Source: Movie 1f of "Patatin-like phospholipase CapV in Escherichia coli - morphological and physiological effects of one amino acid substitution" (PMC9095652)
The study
The authors overexpress CapV, or a variant with a single amino acid substitution (Q329R, glutamine 329 to arginine), from an arabinose-inducible plasmid (pBAD28) in E. coli, and examine the cells' shape, motility and physiology. The main host is the K-12 derivative MG1655, normally a short rod that can swim with flagella.

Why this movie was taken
It belongs to a set of six light microscopy movies of MG1655 carrying empty vector, wild-type CapV or CapV Q329R, examined 4 and 6 h after induction. This one is CapV Q329R at 6 h, induced with 0.1% L-arabinose in tryptone broth (TB) at 37 °C. It is a single panel, in transmitted light; no fluorescent marker is mentioned. The 6 h is the time since induction, not the length of the movie. The frame interval, real duration and scale are not given, and no clock or scale bar is visible in the frames supplied.

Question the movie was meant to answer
What shape and length are the cells at this time, and do any of them move actively?

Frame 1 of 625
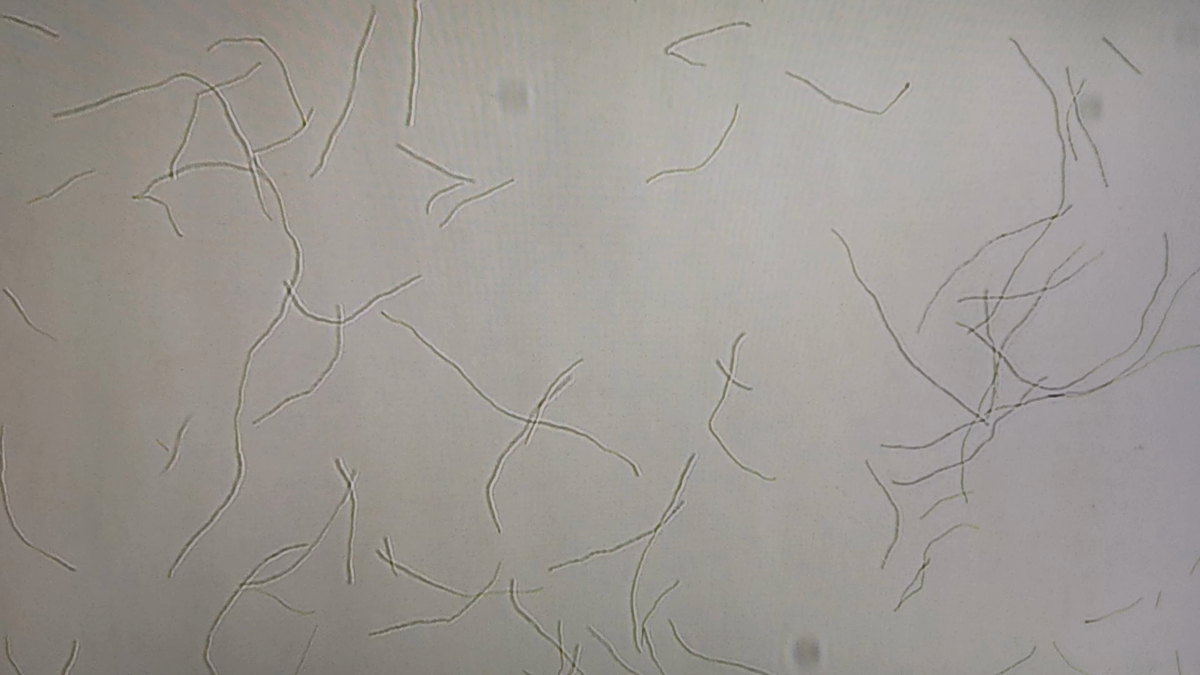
These Escherichia coli cells have kept elongating without separating into daughters, leaving most as filaments many times longer than they are wide. Normally MG1655 inserts new wall along its sides, roughly doubles in length, then assembles an FtsZ ring at midcell and splits into two short rods; rotary flagella let those rods swim. Here the cells carry CapV Q329R, induced for 6 h. CapV is a patatin-like phospholipase; in the Vibrio cholerae antiphage system it is switched on by the cyclic dinucleotide cGAMP, made by DncV, and kills the host cell (PMC12802263). The movie asks what the substituted protein does to cell form and to swimming.

The filaments keep a nearly even, narrow width, so lateral growth and rod-shape control apparently still work while division fails. Most look continuous, but some look beaded, with paler gaps along the body, for instance below centre and toward the right. The gaps could be septa between unseparated cells, uneven cytoplasm, or only an effect of focus and compression, so without a wall or membrane stain some may be chains. Lengths vary widely, with a few much shorter cells, perhaps because induction or residual division differs between cells. Gentle curves suggest flexible bodies; the sharper kinks could be bends, unseparated junctions or overlapping ends. There is no widespread lysis. One frame cannot show whether any filament swims, and flagella are not resolved here.

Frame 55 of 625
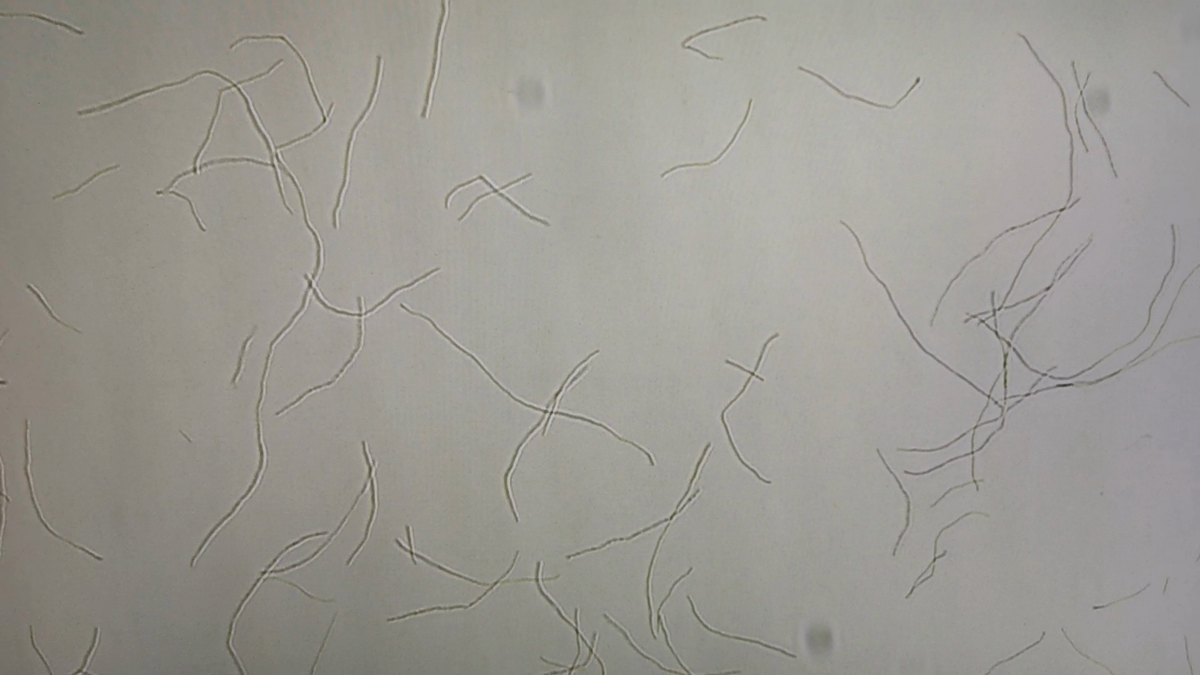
Several filaments are moving while most of the longest ones stay put, so failed division has probably not abolished motility in every cell. A straight filament in the upper left-centre slides lengthwise across two stationary neighbours by roughly four-fifths of its own length, showing that their sharp meeting point was separate cells overlapping. Others also travel along their own axes, but in different directions: a short cell on the left moves up by more than its own length, one near the upper right corner moves about a length toward the lower right, and a filament about twice as long as the straight one slides downward by about a third of its length. The whole view shifts and shrinks slightly too, but that is common to all cells and does not explain these relative displacements.

Flow would normally carry neighbours together, so flagellar propulsion is the better explanation, though local currents and unresolved flagella leave it unproven. The longest, crossing filaments probably stay because of drag, surface contact or entanglement. Right of centre a bent filament turns clockwise by about 15 degrees, and one lower-left filament bends and pivots where it meets another. I see no division or measurable elongation.

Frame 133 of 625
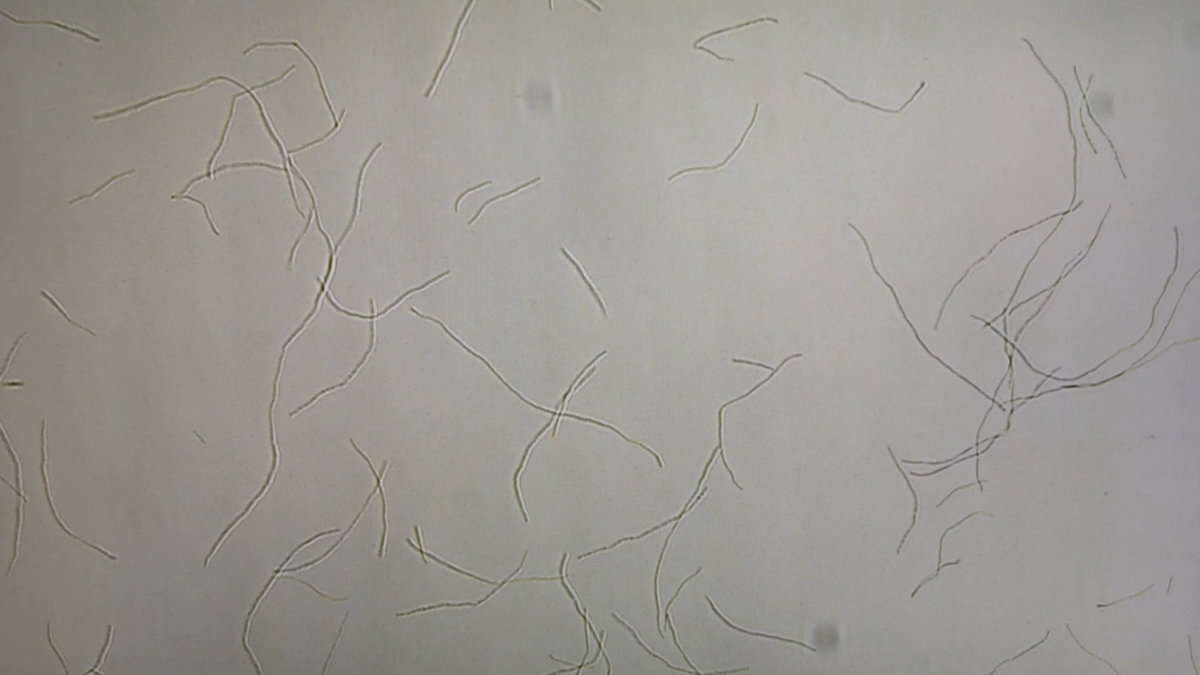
Several filaments keep translocating independently, and some roll as they go, which strengthens the case for active swimming. The straight cell that crossed its neighbours has left them and keeps going toward the lower right at a fairly steady pace, turning gradually to a steeper course. To its left, a longer filament slides down onto the very long stationary one while a short filament travels up toward that same cell. Opposite courses between such close neighbours are hard to attribute to one shared current.

The short climbing cell and the straight cell are slightly curved, and their bow flips from side to side about every seven to nine frames, whereas a curved stationary cell beside the straight cell's starting point keeps its bow throughout. A curved body turning about its long axis would look like this. Rolling of the body against rotating flagella is known from swimming E. coli, so the flagella, though unseen, are probably turning.

In the right-hand tangle, one long filament slides lengthwise while tilting counterclockwise: its free end pushes out past its partners and its other end draws back, so length and crossing do not always immobilise these cells.

Other cells turn or bend without travelling: right of centre, both arms of a bent filament swing clockwise, and a lower-left filament has reshaped its bend. I see no division or lysis.

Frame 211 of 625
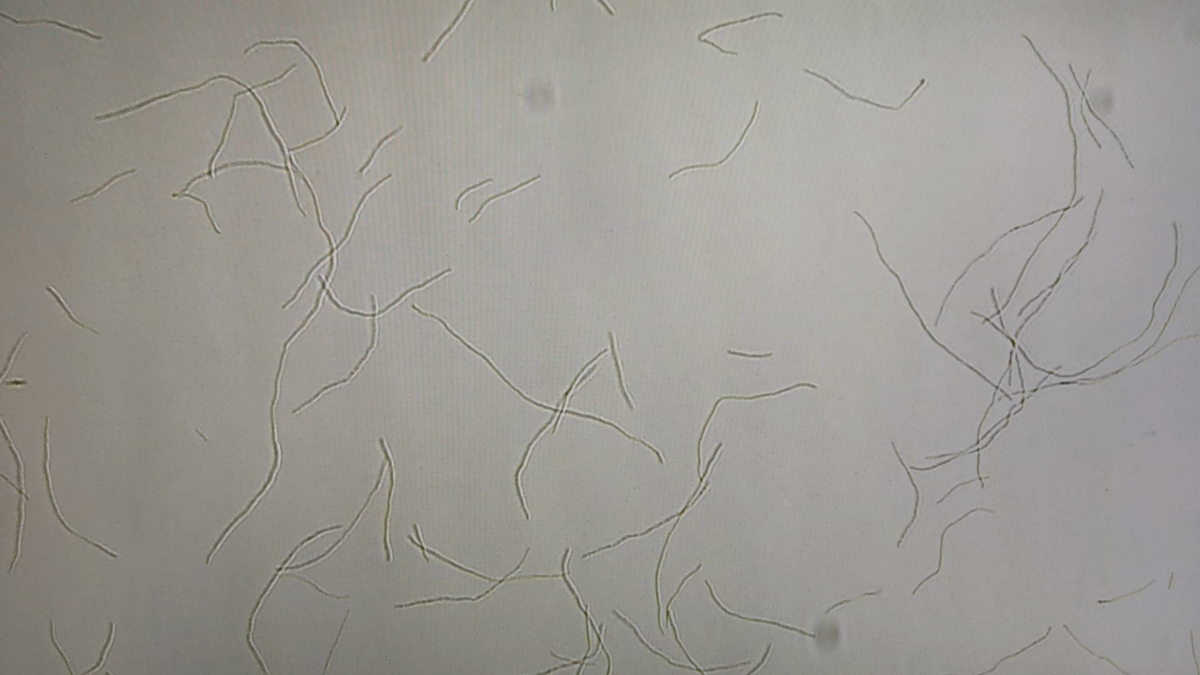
Separate filaments continue to propel themselves through shared surroundings, and the crossings make directed swimming more convincing. Left of centre, the short cell heading up emerges beyond the very long stationary filament, while the longer one heading down pushes its leading end out the other side. They pass in opposite directions, so a shared current is a poor explanation. The straight central cell keeps its course, still bending gradually clockwise.

In the right-hand tangle, the long filament that had been sliding now mostly turns: it tilts further counterclockwise by roughly ten degrees and lies down along a neighbour, with little further lengthwise travel. Off-centre thrust or contact with its partners could turn it.

Two apparent branches prove to be overlaps. Right of centre, the bent filament keeps turning clockwise and moves clear of a short cell; lower down, another short cell leaves a bent filament that keeps roughly its length, arguing against division. Once free, this departing cell rolls as it travels left, its curved body flipping its bow about every 15 frames. In the lower left, a bent filament swings nearly straight, so its bend is flexible rather than fixed in the wall.

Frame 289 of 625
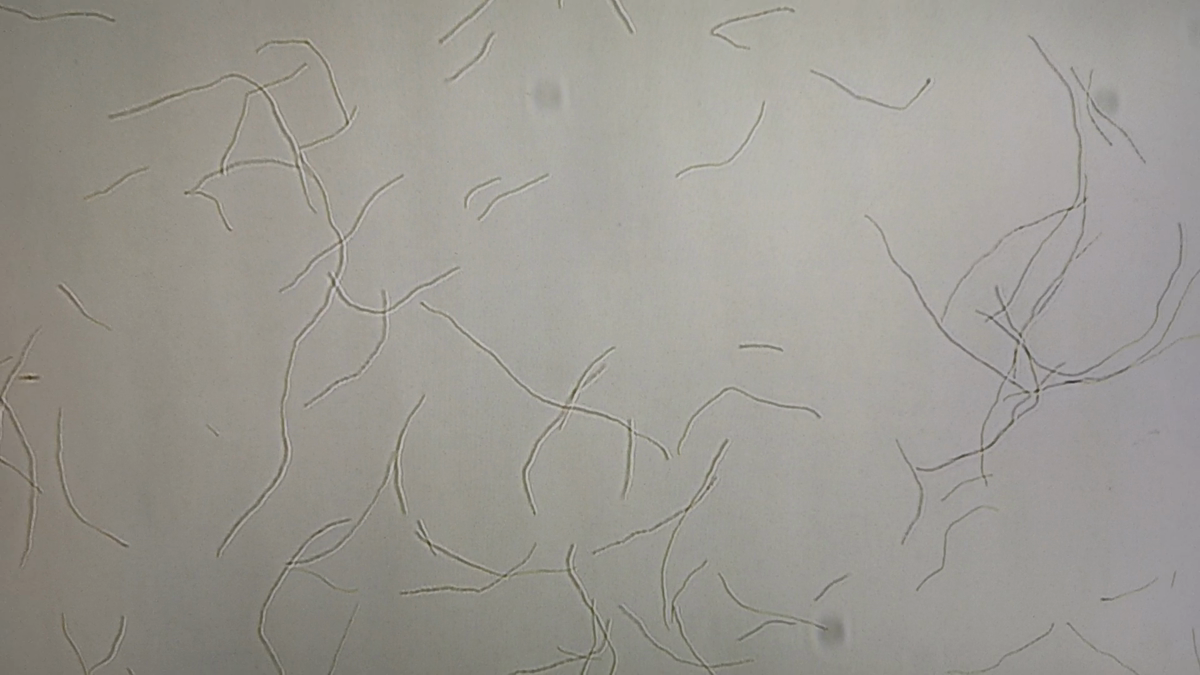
Two short cells swim through each other in opposite directions, among the clearest signs of self-propulsion in the movie. In the lower right-centre, the cell that had left the bent filament keeps travelling left, while a second one comes up from the lower edge; between about frames 239 and 277 they cross each other on top of a curved filament, and each holds its own heading. No single current could do this.

The short cell that passed beyond the very long filament keeps heading up and right, covering about two of its own lengths. Its body flips its curve about every ten frames, as expected of a slightly helical body rolling against its flagella. The straight central cell overlaps a long, stationary filament, and its course has curved past vertical. Steady turning resembles the circling of E. coli near surfaces, clockwise at a solid wall and counterclockwise at a liquid-air interface (PMC4438609), though that is only a guess here.

Longer cells move differently. A lower-left filament slides upward by about a third of its length, and the filament that had been heading down only tilts, perhaps held by contact. Right of centre, the bent filament turns largely as a unit, so its body holds some stiffness. The short cell above it keeps its place, yet its bow changes sides, so it rolls without travelling.

In the right-hand tangle, two closely aligned filaments separate at their upper ends. I see no clear division or lysis.

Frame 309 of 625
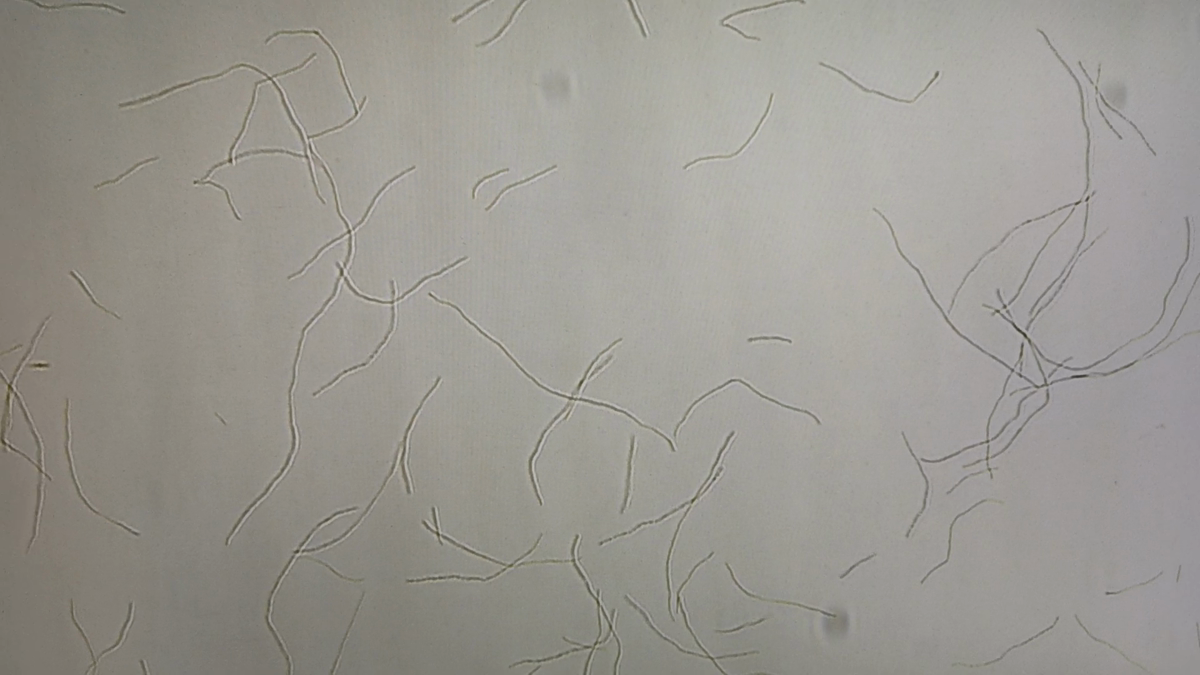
The two short cells that have just crossed keep driving themselves apart along their own axes. In the lower right-centre, one advances up and right by about half its length, its curved body still rolling, while the other slides the opposite way and draws clear of the curved filament. Self-generated thrust, presumably from flagella, explains this better than one local current.

The straight central cell also pulls free of the long filament it was crossing, advancing about a third of its length without dragging that filament along, so the two were not stuck together. Its heading barely turns, which neither supports nor rules out the surface circling I guessed at. The short cell near the top edge keeps its course too.

Right of centre, both arms of the bent filament rotate together by roughly ten degrees with little translation, perhaps from unbalanced thrust on a fairly stiff body. In the right-hand tangle, the filament that had pushed furthest up draws back a little among its partners. The longest filaments mostly stay put. I see no clear division or lysis.

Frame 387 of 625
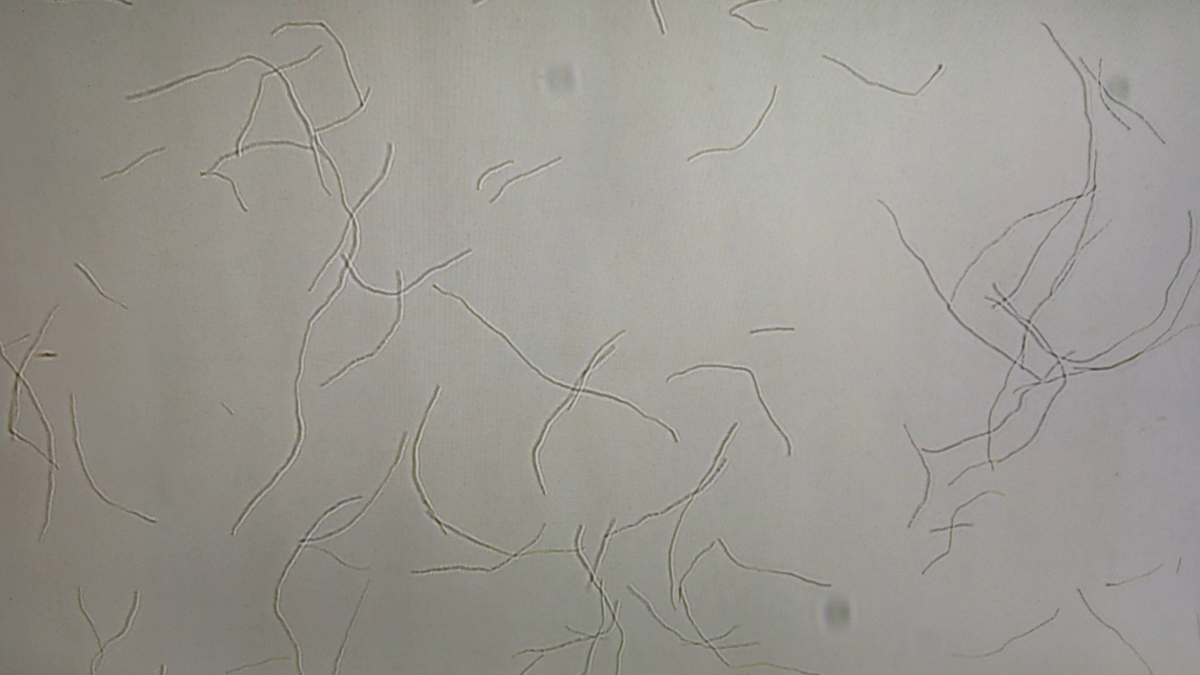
Swimming and turning continue, and some filaments now back up along their own axes. Left of centre, the filament that had slid upward slides back down by about a quarter of its length, then its lower end comes to lie along a neighbour. In the right-hand tangle, a long filament pushes up past its partners again. E. coli can escape jams by backing up through a head-to-tail reversal of swimming (PMC7326100), so reversed flagellar thrust is a good guess, with elastic recoil from contact as the alternative.

In the lower right-centre, the short cell heading up and right travels about two of its own lengths, rolling about every ten frames, levels its course and crosses a bent filament that stays put. The straight central cell advances about one length into the cluster below, its heading swinging further past vertical. Both veer clockwise as viewed, which modestly supports circling near a surface, though local flow or contact could also steer them.

Right of centre, the bent filament rotates almost 40 degrees clockwise, nearly in place and largely keeping its bend, which fits off-centre flagellar thrust on a fairly stiff body. The upper-left filament instead pivots counterclockwise by nearly 20 degrees across the very long stationary one. The sense of turning is therefore not shared by all. In the tangle, closely aligned filaments part sideways, so they were not firmly joined there. I see no clear division or lysis.

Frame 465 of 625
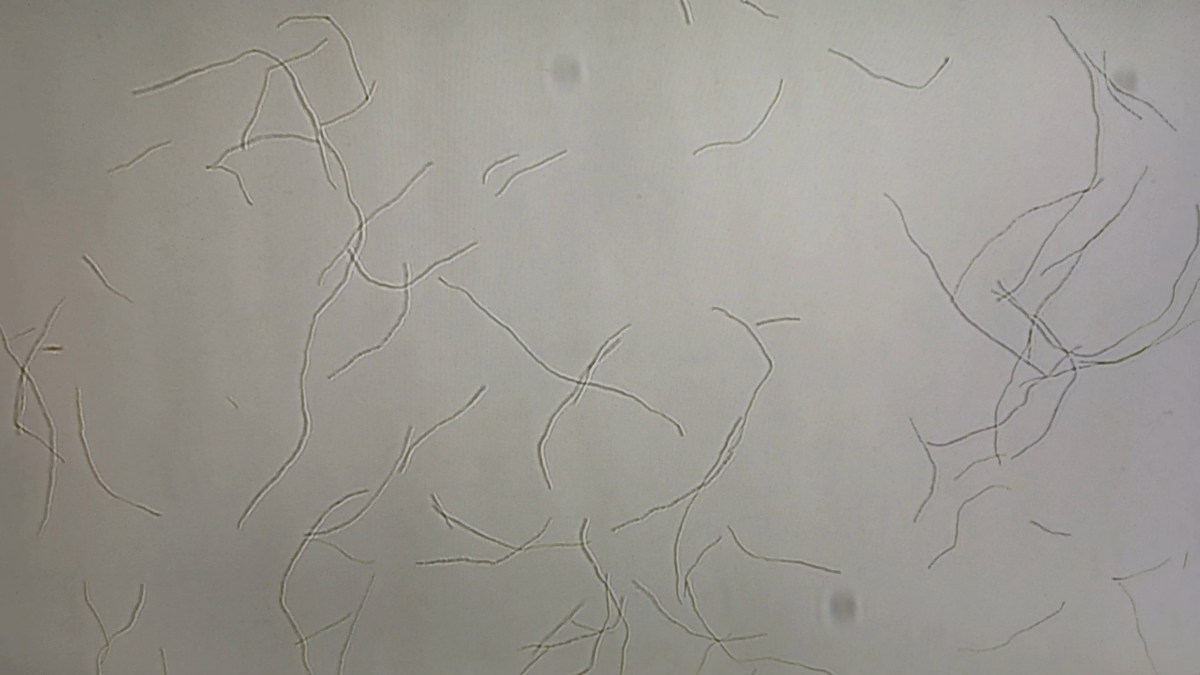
Clockwise turning is now common among the moving cells, which mildly supports my guess that flagellar rotation near a surface steers them. In the lower right-centre, the short cell clears the bent filament, travels more than two of its own lengths, and turns from slightly upward to downward, its curved body still rolling about every ten frames. The straight central cell swims right through its cluster toward the lower left, veering clockwise by roughly another 25 degrees. A short filament near the lower edge steers the opposite way, curving gradually counterclockwise as it heads up and right, so the pattern is not universal.

Longer cells turn clockwise without travelling far. The bent filament right of centre rotates about another 50 degrees, its bend largely intact. The upper-left filament has reversed its pivot and now swings back clockwise. A cell that reverses its turn near its contact is hard to explain by steady surface circling alone, so a change in thrust or contact must also matter. Left of centre, one half of an apparent long arc swings away from the other, so that arc was two overlapping cells.

In the right-hand tangle, a filament's upper end sweeps outward, clockwise, while its lower part stays among its partners, probably because contact restrains it. I see no clear division or lysis.

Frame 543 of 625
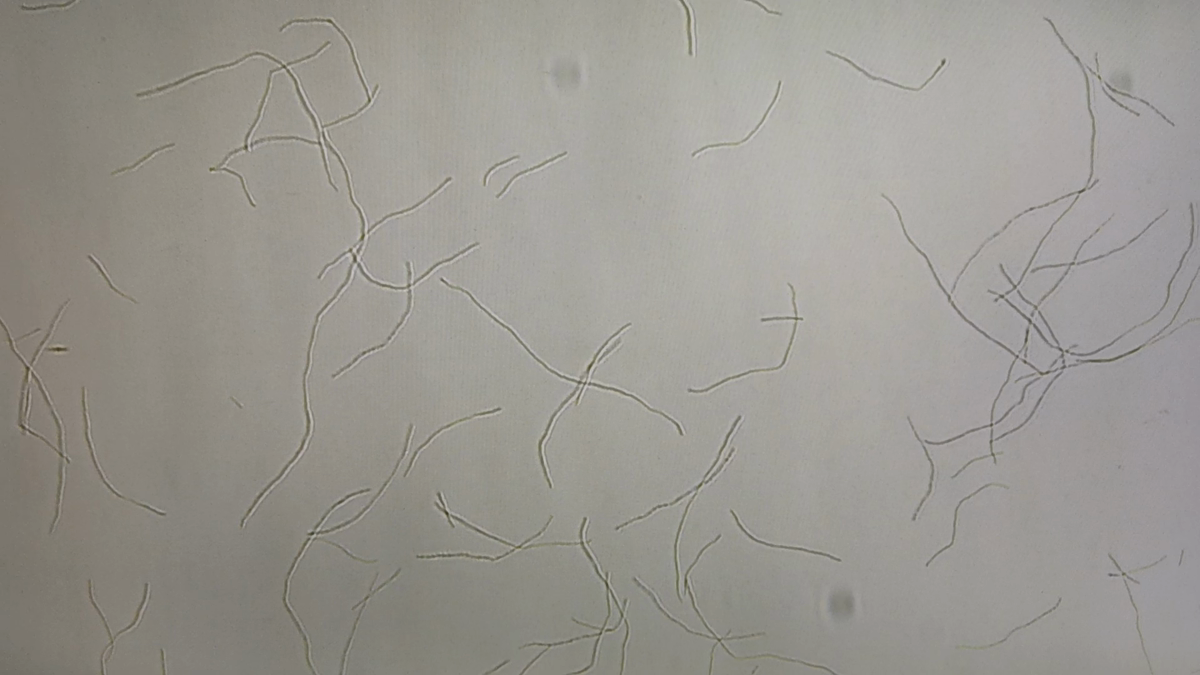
Clockwise turning still dominates among the moving cells, as expected if flagella and counter-rotating bodies act against a nearby surface. The flagella are not resolved, but the body's rolling is: in the lower right, the short cell's slight curve flips from side to side about every ten frames while it advances roughly two of its own lengths, steepens its downward course and reaches the filament near the corner. The straight central cell emerges from the lower-left side of its cluster, still veering clockwise, and is leaving the view at the lower edge. A short filament near the lower edge instead bears up and right, curving slightly the other way, so the bias is not universal.

The bent filament right of centre turns another 45 to 50 degrees, both arms together. One arm sweeps over the short neighbouring cell without dragging it along, so local flow is an unlikely cause. The bent filament keeps its bend to one side, so it turns in the plane of view rather than rolling as the swimmers do. Other long cells are only partly free: below centre-left, one swings and bows its far end while the other end barely moves, and a tangle filament pivots similarly. That fits distributed thrust working against contact. I see no clear division or lysis.

